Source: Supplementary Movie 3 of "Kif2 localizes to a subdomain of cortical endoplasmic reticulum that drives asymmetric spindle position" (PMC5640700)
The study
The authors use transparent embryos of the ascidian Phallusia mammillata to ask how the cell cortex influences microtubules and the position of the mitotic spindle during early cleavage.

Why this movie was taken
It is part of the basic description of microtubule organisation in live embryos, one of a set covering successive cleavage stages; this one is labelled 16-32 cell stage. No perturbation is mentioned. Microtubules are labelled green with Ensconsin::3GFP, a microtubule-binding protein fused to GFP; chromosomes and cell membranes are not labelled. Live confocal 4D imaging, single panel, vegetal view, with the posterior of the embryo at the bottom. Whether each frame is one optical plane or a projection is not stated. The printed clock runs from 0 to 72 min over 146 frames, so about 0.5 min per frame. Scale bar 30 µm.

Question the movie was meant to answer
How are microtubules, asters and spindles arranged in the different cells over this period, and how do their size, shape and position compare between cells and within each cell?

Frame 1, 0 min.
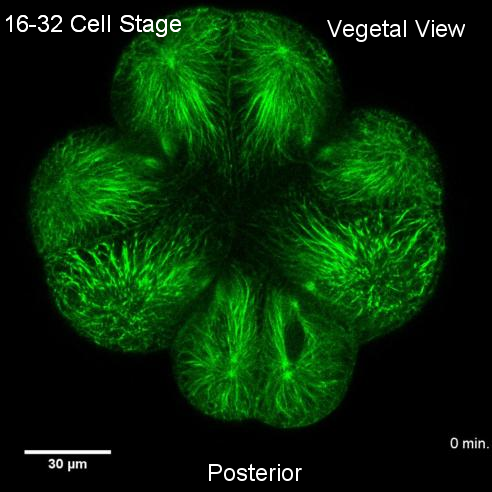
The vegetal half of an early ascidian embryo has just divided, and its eight visible blastomeres are probably entering interphase of the 16-cell stage. They form mirror-image pairs: by the known ascidian cell map, A5.1 at the anterior midline, A5.2 beside it, B5.1 posterolaterally and small B5.2 at the posterior pole. Ensconsin::3GFP decorates microtubules, which grow outward from centrosomes. In each cycle an interphase aster gives way to a bipolar spindle, whose position and orientation set the plane and equality of cleavage. In other work, a posterior cortical structure, the CAB, draws one spindle pole toward it in the germline lineage, making division unequal; B5.2's small size fits that history.

No spindles are visible now. Long microtubules sweep from bright centrosomal foci, which in the A5.1 cells lie toward the outer anterior side, with the densest bundles running back inward. Paired bright tips face each other across the A5.1/A5.2 borders, and on one side across B5.1/B5.2, probably midbody remnants linking recent sisters. In one B5.2 cell, microtubules skirt a dark oval, likely the re-formed nucleus, with the centrosome on its posterior side. B5.1 shows shorter, dotted filaments, perhaps because its aster is sectioned obliquely. The movie will ask how these asters become spindles, and where each settles.

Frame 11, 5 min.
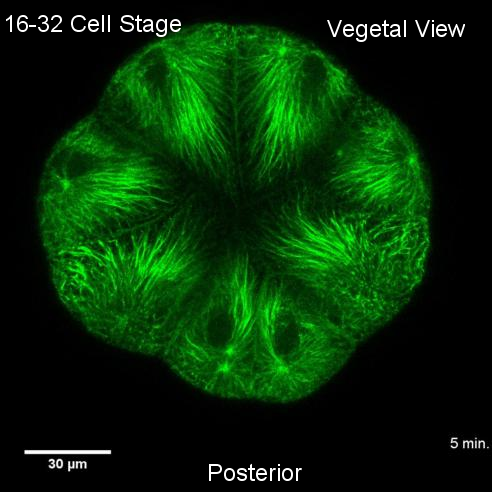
The embryo has moved further into interphase: blastomeres flatten against each other, closing the clefts and smoothing the outline, probably as the cortex relaxes after cytokinesis and cell contacts spread. The paired midbody-like tips have largely gone, through disassembly or by leaving the plane.

Nuclei now exclude microtubules as dark ovals in both A5.1 cells, one A5.2 and both B5.2 cells. The pointed B5.2 nucleus seen earlier has grown rounder, consistent with nuclear swelling after mitosis, though a changing section could contribute.

One B5.2 cell clearly has two centrosomal foci posterior to its nucleus, so the centrosome has duplicated and its copies are separating. This pair was already faintly resolvable at 0 min and has moved only slightly further apart, to about 6 µm. The asters remain eccentric: centrosomes sit toward the outer surface in A5.1 and A5.2, sending their longest microtubules inward. In B5.1, curved filaments run beneath the outer cortex. No spindle has formed.

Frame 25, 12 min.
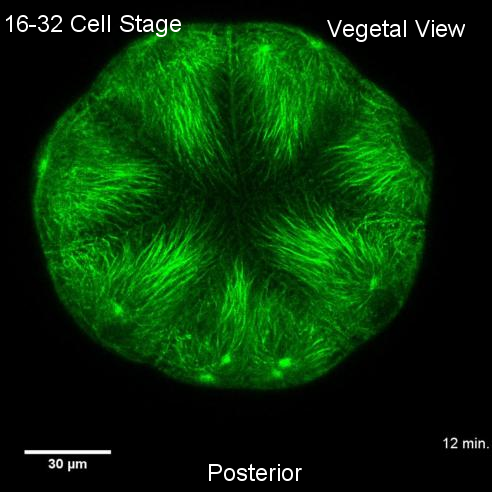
The embryo is still in interphase, with long asters and no spindles, but its centrosomes are moving into paired positions that probably prefigure the spindle poles. In the B5.2 cell that already had two foci, they have spread from about 6 to 9 µm, and the other B5.2 cell now resolves into two compact foci about 5 µm apart. Both pairs lie near the posterior cortex. Motors sliding or pulling on astral microtubules probably drive this separation, and the CAB may contribute, but neither is visible here.

One A5.1 cell shows two foci about 18 µm apart along its outer side, so its centrosomes are probably more widely separated. Each B5.1 cell now shows a centrosomal focus with a dark, probable nucleus on its outer side, supporting oblique sectioning as the reason its aster looked fragmentary. The A5.1 and B5.2 nuclei are no longer distinct, more likely through nuclear movement or a shifted section than envelope breakdown, since interphase arrays persist. Continued flattening of the blastomeres against one another has nearly rounded the embryo's outline.

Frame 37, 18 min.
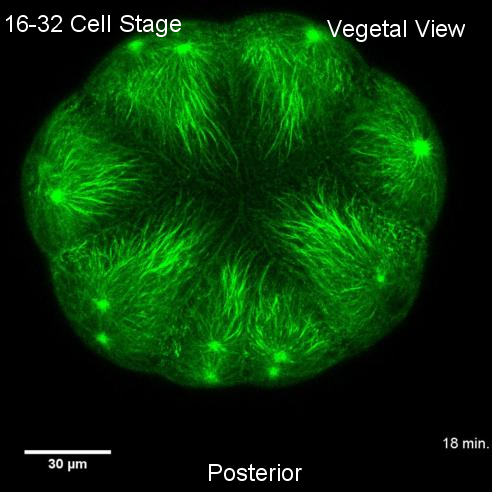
The anterior blastomeres are probably entering mitosis. Compact, bright asters with short rays now form in the A5.1 and A5.2 cells, as expected when centrosomes mature and nucleate more, shorter microtubules, although long inward interphase bundles persist and no bipolar spindle is visible. In one A5.2 cell, a bright aster appeared within about two minutes where the nucleus had excluded microtubules; envelope breakdown or a change in section could explain the nucleus's disappearance. These cells now bulge and clefts reopen between them, reversing the earlier flattening. Mitotic cortical stiffening is the likely cause. The B-line outline stays smoother, so these cells may lag.

The second A5.1 cell now shows paired foci about 17 µm apart, and one B5.1 cell a pair about 12 µm apart. The wider B5.2 pair has lengthened only to about 10 µm but turned nearly anterior-posterior, with one centrosome staying close to the posterior cortex. That fits CAB-directed capture of one pole, though the CAB is unlabelled.

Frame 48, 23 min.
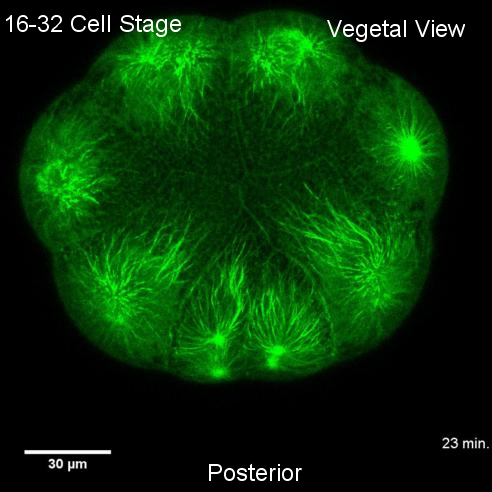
The anterior blastomeres are moving from interphase arrays to mitotic ones, ahead of the B-line. The long inward microtubules of A5.1 and A5.2 shorten progressively, and in one A5.1 they now reach only about half as far, leaving the embryo's centre nearly empty. Mitotic kinase activity probably raises catastrophe frequency while centrosomes nucleate more, shorter microtubules. Asters in A5.1 and one A5.2 have also shifted a few micrometres inward from the outer cortex, perhaps as the arrays reorganise around chromosomes. Microtubules arch between the two foci of one A5.1, suggesting early spindle assembly, but no clear bipolar spindle has resolved. In the other A5.2 they ring a dark centre, either chromatin or a nuclear remnant, or a spindle pole seen obliquely.

B5.1 and B5.2 keep long inward bundles, supporting their lag. B5.1's compact foci blur within about a minute, most likely by leaving the plane. The wider B5.2 pair stays anterior-posterior, about 11 µm apart, with a larger inner aster; the other pair appears closer, possibly tilted.

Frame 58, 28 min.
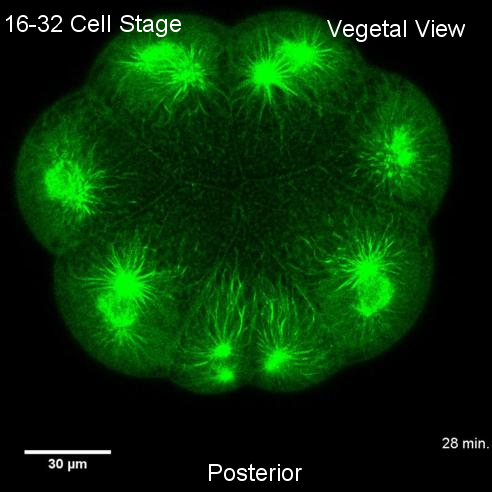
Mitotic entry now spreads to B5.1, while B5.2 begins to follow. Both B5.1 cells replace their long inward microtubules with dense, short-rayed asters within about three minutes, one slightly before its partner. Each array runs roughly anterior-posterior: a large inner aster, an oval of microtubules with a dimmer interior, and a weaker outer pole. Microtubules are probably invading the former nuclear region to build a spindle around unlabelled chromosomes; the unequal asters may be real or reflect tilt. A similar ring in one A5.2 favours an oblique early spindle there too. Both A5.1 cells now show near-bipolar, mirror-image arrays, their poles about 13–14 µm apart.

B5.2 retains long microtubules, but they thin and shorten. Its wider centrosome pair steadily closes from 11 to 9 µm, through tilt or early spindle forces drawing the poles together. The posterior cortex bulges away from that pair, probably through mitotic rounding, so its outer centrosome is now less close to the cortex.

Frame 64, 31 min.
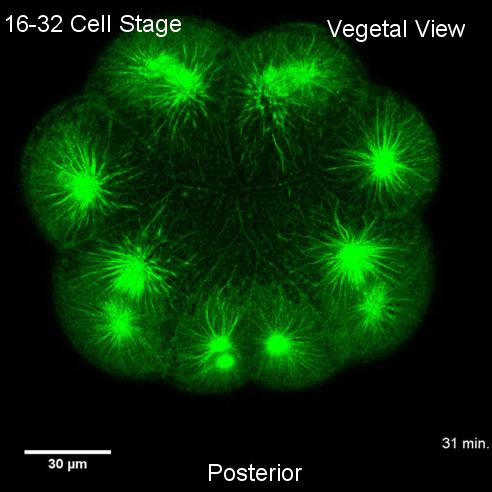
The B5.1 spindles are lengthening, probably toward or into anaphase, while B5.2 replaces its interphase array. In B5.1, the poles move apart from about 13 to 17–19 µm and the oval of microtubules resolves into two asters with a dimmer zone between them. Most of the movement is by the inner pole, which goes deeper into the embryo; its aster stays much larger than the outer one, so this inequality persists as the spindle matures, though tilt could exaggerate it. Without labelled chromosomes, anaphase remains an inference.

Both A5.2 cells now show one compact aster with long rays, and the ring has faded, which fits a tilted spindle with one pole in plane. A5.1 asters also extend longer microtubules inward, while one pole breaks into dots, probably by leaving the section.

B5.2's long bundles shorten into compact asters. Its visible pair closes further to about 6 µm and draws back from the posterior cortex, so CAB-directed capture is not evident at this moment.

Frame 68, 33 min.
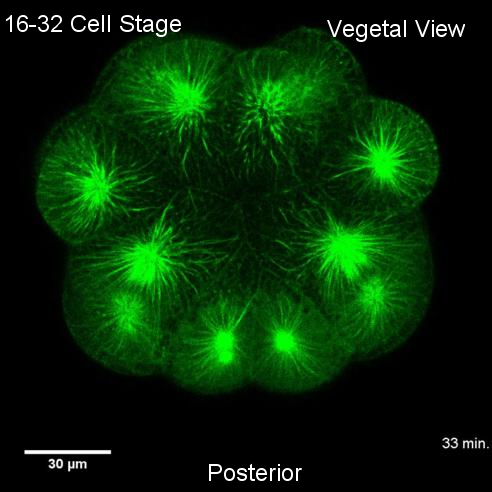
The A-line cells are probably passing from anaphase into telophase, with B5.1 following, as spindles give way to enlarging asters. In both A5.1 cells the dense bar between the poles fades while inward astral rays persist or lengthen. Falling Cdk1 activity could drive this, though the spindles may also be leaving the section. In one A5.1 the anterior outline notches from about 32 min between the inner pole and the outer, lateral pole, across the spindle axis. A cleavage furrow is therefore probably beginning there, before any B5.1 furrow, separating an inner daughter beside the midline (probably A6.1) from an outer one (probably A6.2). That cell's inner aster remains a wreath of short filaments around an emptier centre, so its dotted look may reflect hollowing as microtubules release from the centrosome, not only a section beside it.

In B5.1, the inner asters send microtubules much farther toward the embryo's centre, while the outer ones dim. Their poles lie about 19 µm apart, little farther than at 31 min, and the asymmetry persists.

B5.2 still lags: long bundles shrink further, and its visible pair closes to about 5 µm, suggesting a compact, probably tilted mitotic spindle.

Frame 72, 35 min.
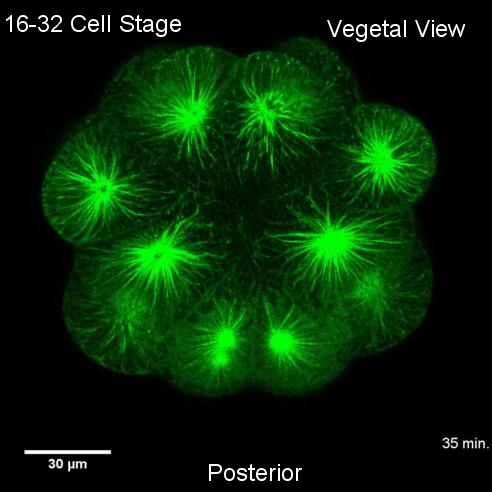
Chromosome segregation is giving way to cytokinesis in the anterior cells and probably reaching late anaphase or telophase in B5.1. Both A5.1 cells now show a lobed anterior outline: a rounded inner part around the large aster, and an outer lobe over the place where the second pole faded. On one side a curved border runs between them, so these are probably daughters being separated by a furrow, although membranes are unlabelled.

Both B5.1 inner asters move a further 5 µm or so toward the midline while their outer partners barely shift and fade, opening the pole gap to about 20–22 µm. Dynein pulling on the inner aster's long rays could drive this one-sided movement, but forces are not visible here.

Small dark centres now appear in a B5.1 aster and an A5.2 aster too, favouring genuine hollowing of late-mitotic centrosomes. The dotted A5.1 aster regains continuous rays around a smaller gap, so its earlier look was partly sectioning.

In B5.2, the visible poles separate from about 5 to 8 µm, mainly by inner-pole movement, through spindle elongation or rotation into plane. The inner aster is larger.

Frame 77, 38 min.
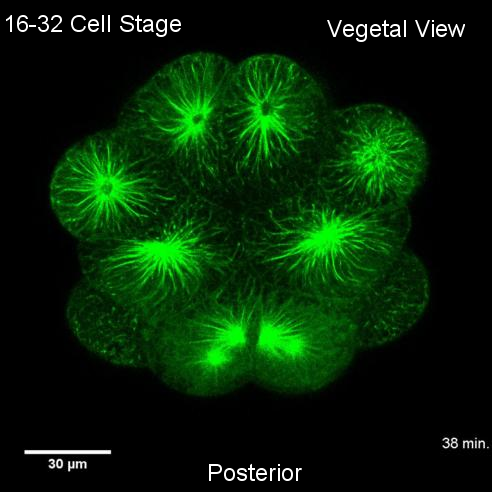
Cytokinesis now reaches B5.1 as A5.1 completes or nearly completes it, while B5.2 enters late mitosis. The outer A5.1 lobes drop out of the section, leaving rounded inner daughters; one cell's profile narrows from nearly 50 µm at 31 min to about 33 µm. On each side, the B5.1 outline notches between the large inner aster and the posterolateral part, where the outer aster fades, leaving scattered microtubule dots, probably a near-cortical section. Rays from the inner asters bend posteriorly as if following a new boundary, though membranes are unlabelled. These asters stop advancing and flatten roughly across the former spindle axis, perhaps as their centrosomes begin to split.

Both A5.1 cells and one A5.2 develop clear dark aster centres, up to about 4 µm wide, while their rays extend. This strengthens true hollowing as central microtubules release or lose stability; a nearby re-forming nucleus could contribute.

Both B5.2 spindles now lie obliquely, poles about 10–11 µm apart. Their larger inner asters move 4–6 µm toward the shared midline border, consistent with anaphase elongation plus rotation; the compact partners lie posterolaterally. In the cell whose poles both stay visible, that posterolateral pole is the centrosome that lay nearest the posterior cortex in interphase.

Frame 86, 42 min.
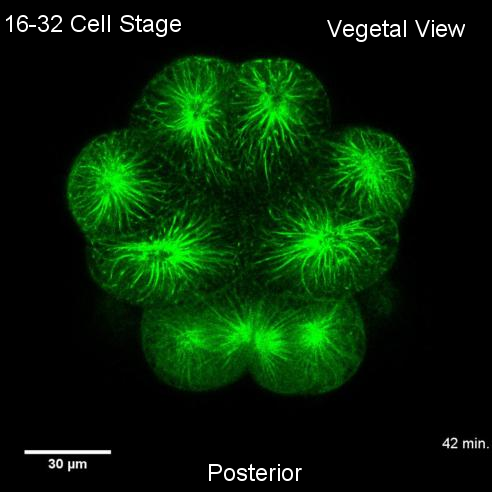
B5.2 is now probably in anaphase: both spindles swing from oblique to nearly transverse while their poles separate from about 10 to 16–19 µm. Most of the rotation takes about two to three minutes, at roughly 11–13° per minute. Other work also finds spindle rotation during the unequal cleavage of B5.2 (PMC5319837). The outer poles now do most of the travelling, about 8–11 µm laterally, while the inner asters stay beside the shared midline border. The spindle midpoints therefore sit some 6 µm medial to the middle of each cell section, a bias toward unequal cleavage. In other work the CAB attracts one pole in these divisions (PMC5319837), so it may hold the inner asters here, but it is unlabelled and no B5.2 furrow shows yet. In the trackable cell, the pole moving away laterally is the one that lay nearest the posterior cortex in interphase, so that early position did not mark a lasting capture.

B5.1's inner asters open into transversely elongated, mottled centres with long rays, consistent with centrosome splitting and microtubule release around a re-forming nucleus. Their posterior edges now round off, and the posterolateral lobes fade from the section, supporting completed or nearly completed cytokinesis. The A-line arrays remain large, but one A5.2 hole filled within a minute, so single-plane gaps are weak evidence for hollowing.

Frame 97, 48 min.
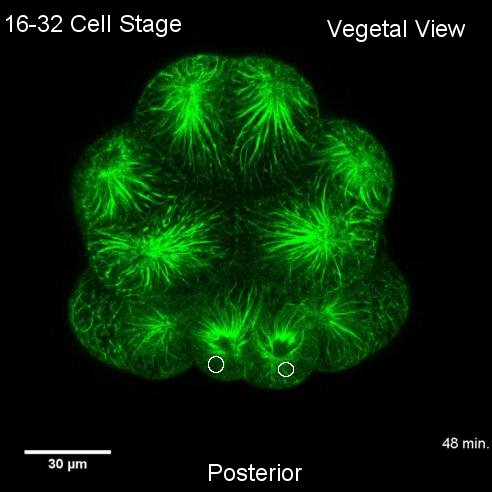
B5.2 completes a strikingly unequal cleavage on both sides, confirming the bias suggested by its medially displaced spindles. Furrows notch the posterior outline from about 43–44 min, one side slightly ahead, and by 48 min each isolates a small medial cell about 20–25 µm wide. These are probably the germline B6.3 cells; their larger sisters, probably B6.4, keep the outer asters. Other posterolateral cells also enter the section, so B6.4's full size cannot be judged.

The B6.3 asters then hollow out, first on the early side (about 44 min) and then on the other (about 46 min), into stable 6–7 µm dark centres rimmed by microtubules, most likely re-forming nuclei. Long rays run anteriorly. The authors' circled posterior region, probably the CAB, stays poor in microtubules in one cell, at about two-thirds of the average cortical signal; in the other, some rays reach it by 48 min. The nucleus or limited space could block microtubules, or the CAB cortex could destabilise them locally.

The A-line and B5.1-derived cells retain long interphase arrays, and a dark, probable nucleus appears in one A5.2-derived cell. The mottled B5.1 centres refill, so centrosome splitting there remains unproven.

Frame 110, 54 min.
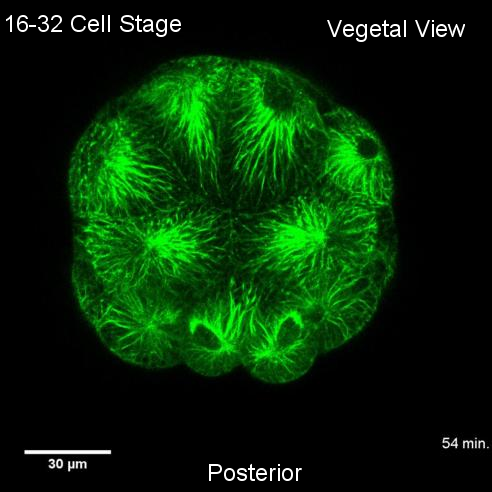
The embryo has returned to interphase, and the small germline-lineage cells, probably B6.3, are already repositioning their microtubule-organising centres. At 48 min each had one bright cap anterior to its nucleus. From about 51 min the nucleus elongates to roughly 10 µm and shifts anteriorly or laterally, while a second focus becomes prominent posteromedially. The two foci now lie about 14–15 µm apart on opposite sides of the nucleus, probably duplicated centrosomes, with one near the former circled region. Astral microtubules now reach the posterior cortex, especially in one cell, so the earlier sparsity was not fixed local destabilisation. CAB-directed pulling could explain the movement, but centrosomes and the CAB are unlabelled.

Dark nuclei become clear in one A5.1-derived and one A5.2-derived cell, by swelling or entering the section, with long microtubules fanning inward. The larger blastomeres flatten together and close clefts, repeating the earlier interphase relaxation; B6.3 still protrudes. B6.4 regains long, spreading asters.

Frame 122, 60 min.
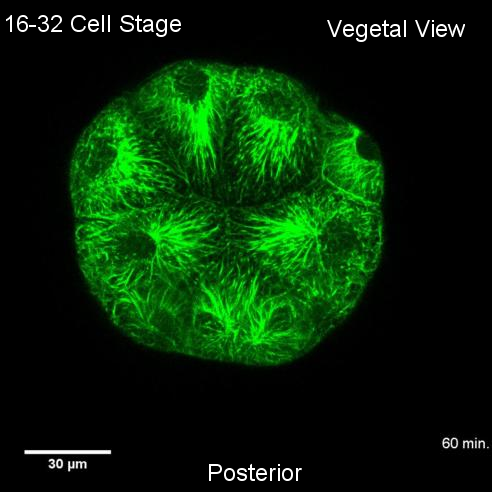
The embryo settles deeper into interphase, and B6.3 now joins the relaxation that its larger neighbours showed earlier. The bulging B6.3 cells flatten and their clefts close over about three to four minutes, leaving a nearly smooth posterior outline by 60 min. This lag matches their late exit from mitosis.

In B6.3, the anterolateral foci fade while the posteromedial ones become the main organisers, sending long microtubules anteriorly and short ones to the posterior cortex. The two cells' foci draw closer across the midline, from about 15 to 12 µm, but show no consistent approach to the posterior cortex, so cell flattening could explain this as well as CAB pulling. The nuclei blur, and the fading foci may have left the plane.

Large nuclei, 12–13 µm wide, appear in one A5.1-derived and at least one B5.1-derived cell, probably through swelling plus entry into the section. The B5.1-derived centrosomes lie medial to their nuclei, with the longest bundles facing the midline. B6.4 asters fragment, probably by leaving the plane. No spindle has formed.

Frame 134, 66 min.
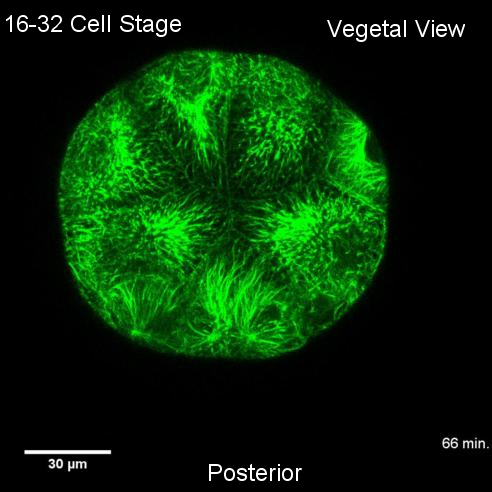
The embryo stays in interphase and packs tighter. Its blastomeres keep flattening against one another, the last anterior and lateral notches fill in, and the outline becomes almost round. No spindle has formed.

In B6.3, the posteromedial centrosomes, still inferred from the foci, remain the main organisers. Their long microtubules now extend forward as dense combs, while short rays reach the nearby posterior cortex. The two cells' foci stop converging, so the earlier closing was not a sustained movement. One focus now lies slightly nearer the cortex, which fits CAB pulling but also simple cell flattening.

On one side, B6.4 regains a clear aster from about 64–65 min, focused almost at the posterolateral cortex and fanning inward, supporting loss from the plane earlier. In the larger cells, nuclei blur and asters become dotted together, probably because the section has shifted. One A5.1-derived array spreads into a Y around its nucleus, perhaps reflecting separating centrosomes.

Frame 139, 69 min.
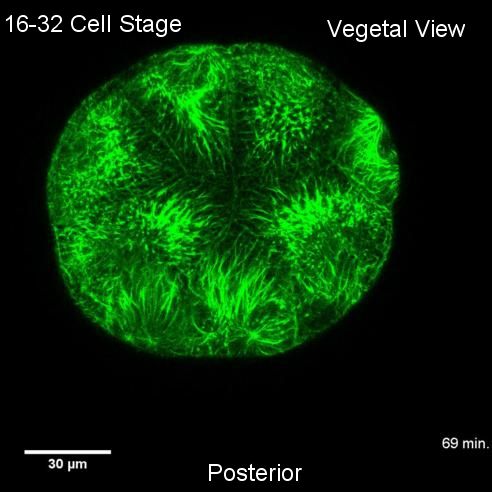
The embryo remains in interphase, with long microtubule arrays and no spindles, but cell packing may be starting to loosen. Late in the interval, shallow notches appear at the anterior midline and on one side at the border between the A5.2- and B5.1-derived cells. Clefts reopened this way at the previous mitotic entry, so early rounding is possible. The section also widens by about 8 µm, as it did before that mitosis. Ascidian blastomeres spread their outer surfaces as they round (PMC5319837), so the widening fits rounding, but a deeper or tilted plane would look similar, and the A-line asters have not become compact.

Both B5.1-derived arrays spread from rounder asters into oblique bands, roughly mirror images, still sending long rays toward the midline. Separating duplicated centrosomes could produce this, but no paired foci resolve.

In one B6.4, the single cortical focus gives way by about 68 min to two, some 7–8 µm apart beside the posterolateral cortex, probably duplicated centrosomes, with a comb of microtubules running inward from them. One B6.3 organiser becomes a clear star near the posterior cortex while its partner blurs, probably as the section shifts. The B6.3 organisers do not draw closer together, giving no evidence of renewed convergence on the midline.

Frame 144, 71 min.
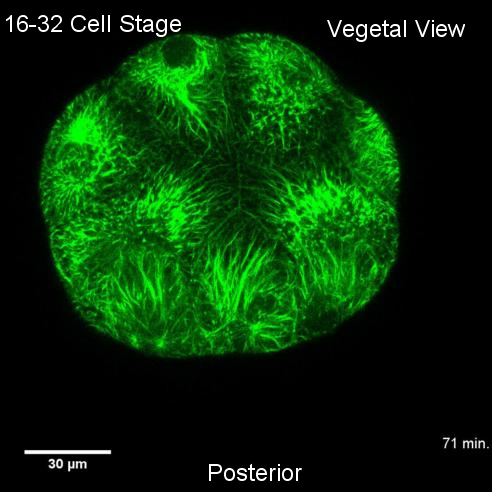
The anterior cells are probably approaching or entering the next mitosis, again ahead of the B-line. Their rounding looks more convincing now: A5.1- and A5.2-derived cells bulge, and clefts deepen at the anterior midline and along their lateral borders on both sides. The section's width has nearly levelled off, at about 125 µm, while the clefts deepen, which fits individual cells rounding, though a shifting plane remains a contributor.

In one A5.2-derived cell, a compact, bright aster forms within about a minute, beside a dimmer region ringed by microtubules. Centrosome maturation could produce this, as could a focus entering the section; its counterpart stays broad.

One A5.1-derived cell shows a clear nucleus about 11 µm wide against the anterior cortex, cupped by its Y-shaped array. That cell has therefore probably not broken down its envelope.

B-line cells keep long interphase microtubules. In one B6.4, the two foci near the posterior cortex sharpen and move slightly apart, to about 9 µm, as expected of separating duplicated centrosomes. No spindle has formed.

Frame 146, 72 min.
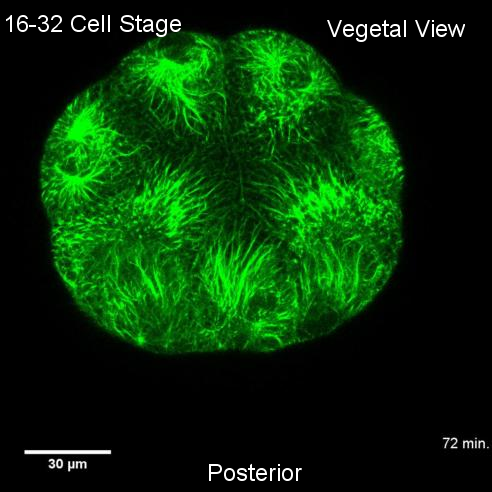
The anterior cells are preparing spindle poles around their nuclei, probably in prophase, which strengthens the case that the A-line enters mitosis first again. In one A5.2-derived cell, a second compact aster appears within about half a minute on the posterior side of the dimmer region, some 17 µm from the first and partly cupping it. In one A5.1-derived cell, two asters about 16 µm apart now flank a dark oval, probably its nucleus. These look like separated, duplicated centrosomes, although a shifting section helps reveal them, and with membranes unlabelled, two neighbouring sisters could contribute to the A5.2-derived pair.

The other A5.1-derived nucleus becomes shallow and indistinct while its array keeps long, curving bundles, so leaving the plane is more likely than envelope breakdown. The B-line also keeps long interphase microtubules. The B6.3 star and one B6.4 focus weaken, probably as the plane shifts. The movie ends before any bipolar spindle forms in this new cycle, so CAB positioning of the next B6.3 spindle remains untested.

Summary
Microtubules in this embryo alternate between long interphase arrays, which fan inward from eccentric centrosomes, and compact mitotic asters that build spindles. Cell identities are inferred from the known map. From 0 to 12 min the vegetal 16-cell blastomeres are in interphase: they flatten together while their centrosomal foci separate. Mitosis then spreads as a sequence. A5.1 and A5.2 convert their arrays at about 18–23 min, B5.1 by 28 min and B5.2 at 31 min, probably as mitotic kinases shorten microtubules and strengthen nucleation at centrosomes. Asters regrow as cells leave mitosis, and cleavage follows the same order: A5.1 probably furrows from about 32–33 min and B5.1 at about 37–38 min. B5.2's spindles rotate to lie transversely beside the midline at 38–42 min and cleave unequally at 43–48 min, leaving small medial cells, probably B6.3. Their centrosomes then reposition around the nuclei, and long arrays and flattened contacts return by 60 min. By 71–72 min the anterior cells are rounding, and paired asters flank probable nuclei, suggesting prophase again.

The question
Partly. Interphase asters are long and eccentric, reaching inward (0, 60 min); mitotic asters are compact (23 min). A5.1 forms near-bipolar, mirror-image arrays about 13–14 µm between poles (28 min), while A5.2 spindles are mostly seen obliquely. B5.1 spindles run roughly anterior-posterior, with a much larger inner aster, and lengthen from about 13 to 20–22 µm (28–35 min). B5.2 spindles end nearly transverse, 16–19 µm long and medially displaced (38–42 min), before unequal cleavage (48 min). Sectioning limits comparisons of length, aster size and depth. Without labelled chromosomes, membranes or CAB, mitotic phases and the cause of displacement remain inferred.

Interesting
1. B5.2's visible centrosome pair widens to about 11 µm near the posterior cortex, closes to 5 µm, then re-extends and swings transverse at roughly 11–13° per minute. In the cell where both poles can be followed, the centrosome nearest the posterior cortex in interphase becomes the lateral pole and goes to the larger daughter, while its inner partner goes to the small germline cell. This could mean that final spindle position is set late, during rotation, rather than by early capture of the nearest centrosome. Confidence is moderate, because the track is from one cell and tilt could produce the closing. Three-dimensional tracking of centrosomes with a CAB marker, plus laser cutting of astral microtubules, would test it.

2. Mitotic entry runs from the A-line to B5.1 to B5.2, and the A-line again appears first at 71–72 min. Lineage-specific control of cell-cycle timing could explain this: in other work, a β-catenin-dependent programme in six vegetal cells drives cycle asynchrony from the 16-cell stage (PMC5319837), and B5.2 may lie outside it. I am confident of the first sequence, less so of its repetition. A Cdk1 activity sensor, with β-catenin or transcription blocked, or isolated blastomeres, could test this.

3. Blastomeres flatten in interphase and round near mitosis, and B6.3 flattens late, matching its late mitotic exit. Cell-cycle-driven cortical tension could explain this; other work finds ascidian cells stiffen at division and soften afterwards (PMC7966737). Confidence is fairly high for the cycle, low for the mechanism here. Membrane imaging, tension measurements and myosin inhibition in this embryo would test it.

